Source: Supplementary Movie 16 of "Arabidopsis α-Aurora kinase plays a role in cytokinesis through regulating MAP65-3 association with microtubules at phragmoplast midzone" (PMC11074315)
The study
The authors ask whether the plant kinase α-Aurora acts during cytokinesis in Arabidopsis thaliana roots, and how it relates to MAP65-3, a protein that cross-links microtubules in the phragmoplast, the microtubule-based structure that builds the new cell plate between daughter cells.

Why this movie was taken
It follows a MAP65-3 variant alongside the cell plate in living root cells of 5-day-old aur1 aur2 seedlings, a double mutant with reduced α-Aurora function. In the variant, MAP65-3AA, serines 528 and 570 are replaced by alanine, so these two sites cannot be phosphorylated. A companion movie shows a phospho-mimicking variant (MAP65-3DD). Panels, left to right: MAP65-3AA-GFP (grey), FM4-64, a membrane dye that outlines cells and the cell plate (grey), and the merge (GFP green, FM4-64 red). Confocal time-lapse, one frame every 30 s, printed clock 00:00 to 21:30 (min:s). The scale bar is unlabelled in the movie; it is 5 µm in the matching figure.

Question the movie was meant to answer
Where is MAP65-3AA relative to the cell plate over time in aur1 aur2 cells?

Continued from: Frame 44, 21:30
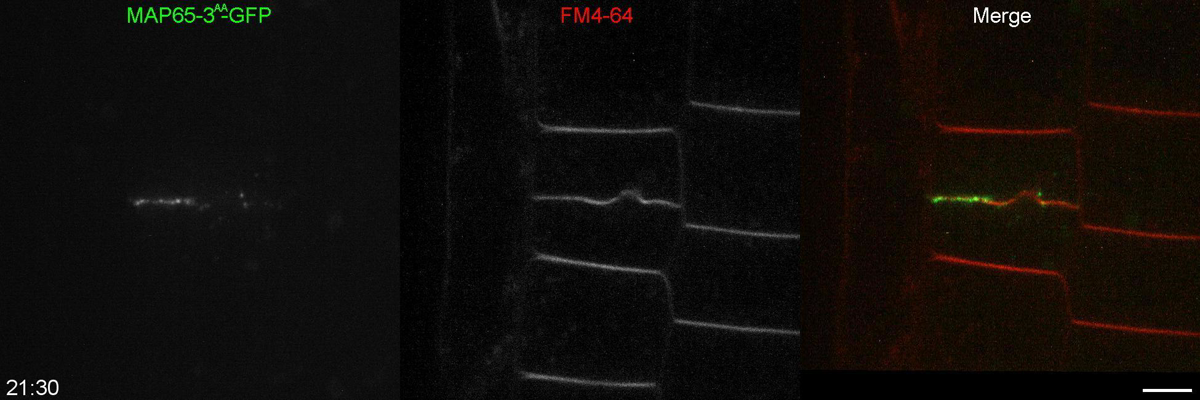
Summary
This root cell completes cytokinesis by extending one arm of a nearly finished plate. Phragmoplast microtubules normally deliver vesicles to a growing rim and disassemble behind it; MAP65-3 cross-links their antiparallel overlaps. At 00:00, the plate reaches or nearly reaches one side wall but ends about 5 µm short of the other. The free edge advances about 1.7 µm by 02:30, gains under 1 µm from then until 10:00, then resumes and appears to meet the wall by 17:30–18:30. The plate's peak is lower and blunter at the end but never flattens; its brief flattening around 04:00 coincides with a change of optical section.

MAP65-3AA follows the advancing rim while remaining over older plate, where its puncta brighten, fade and reappear. The wall-contact spot on the early-attached side fades first, between 08:30 and 10:00. Label on the peak's flank peaks at 14:30–16:00; after about 15:00 the early-attached arm and then the peak dim, while the last-attached arm keeps gaining signal and stays labelled from wall to trough through 21:30. The protein thus outlasts local plate assembly. Whether its microtubules do is unknown here, and focus changes and single-section imaging limit the reading of individual puncta.

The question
MAP65-3AA lies along the plate, on older membrane as well as at the growing rim, and never forms a stable edge-only pattern. At 05:00 it labels both arms with weaker signal at the peak; at 12:00 and 14:30 it also labels the peak and trough. By 21:30 it is largely gone from the early-attached arm but persists across the last-attached one, so removal appears late and uneven, not absent.

Companion movies give context, one cell each. With normal α-Aurora, wild-type MAP65-3 narrows to the two plate edges, leaving the centre almost empty, whereas MAP65-3AA stays across the plate. In aur1 aur2, wild-type MAP65-3 also lingers, while phospho-mimicking MAP65-3DD clears to the edges within about 20 minutes. Together they support phosphorylation promoting release. This movie alone cannot separate lost phosphorylation sites from reduced α-Aurora function, and adds no clear defect beyond that of the mutant.

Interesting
1. The early-attached arm clears before the last-attached one. That order is also seen with wild-type MAP65-3 and normal α-Aurora, and one-sided attachment is usual in root cells (PMC10355833), so it probably reflects the normal sequence. What is unusual is the breadth of label, about 6 µm, against a wild-type domain of about 2 µm (PMC10355833). Volumetric imaging aligned to each side's attachment time would test this.

2. MAP65-3 may part company with microtubules. In companion movies with a tubulin marker, MAP65-3AA, or wild-type MAP65-3 in aur1 aur2, stays on central plate after most tubulin has gone. Retained label here may be protein on a few residual overlaps or on the plate itself. Adding a tubulin marker to this genotype, with photobleaching, would tell.

3. The plate keeps a peak from start to finish. A bent plate also appears with wild-type MAP65-3 in aur1 aur2, but the MAP65-3DD plate is nearly straight; single cells cannot show whether retained cross-linker holds the bend. Laser cutting beside the peak and callose staining would help.

4. From 12:30, faint MAP65-3AA extends into the gap before clear membrane does and stays until contact, so overlaps may bridge toward the wall before each advance. Confidence is moderate, because the gap is near the resolution limit. Fast volumetric imaging of tubulin, EB1 and a vesicle marker could test this.

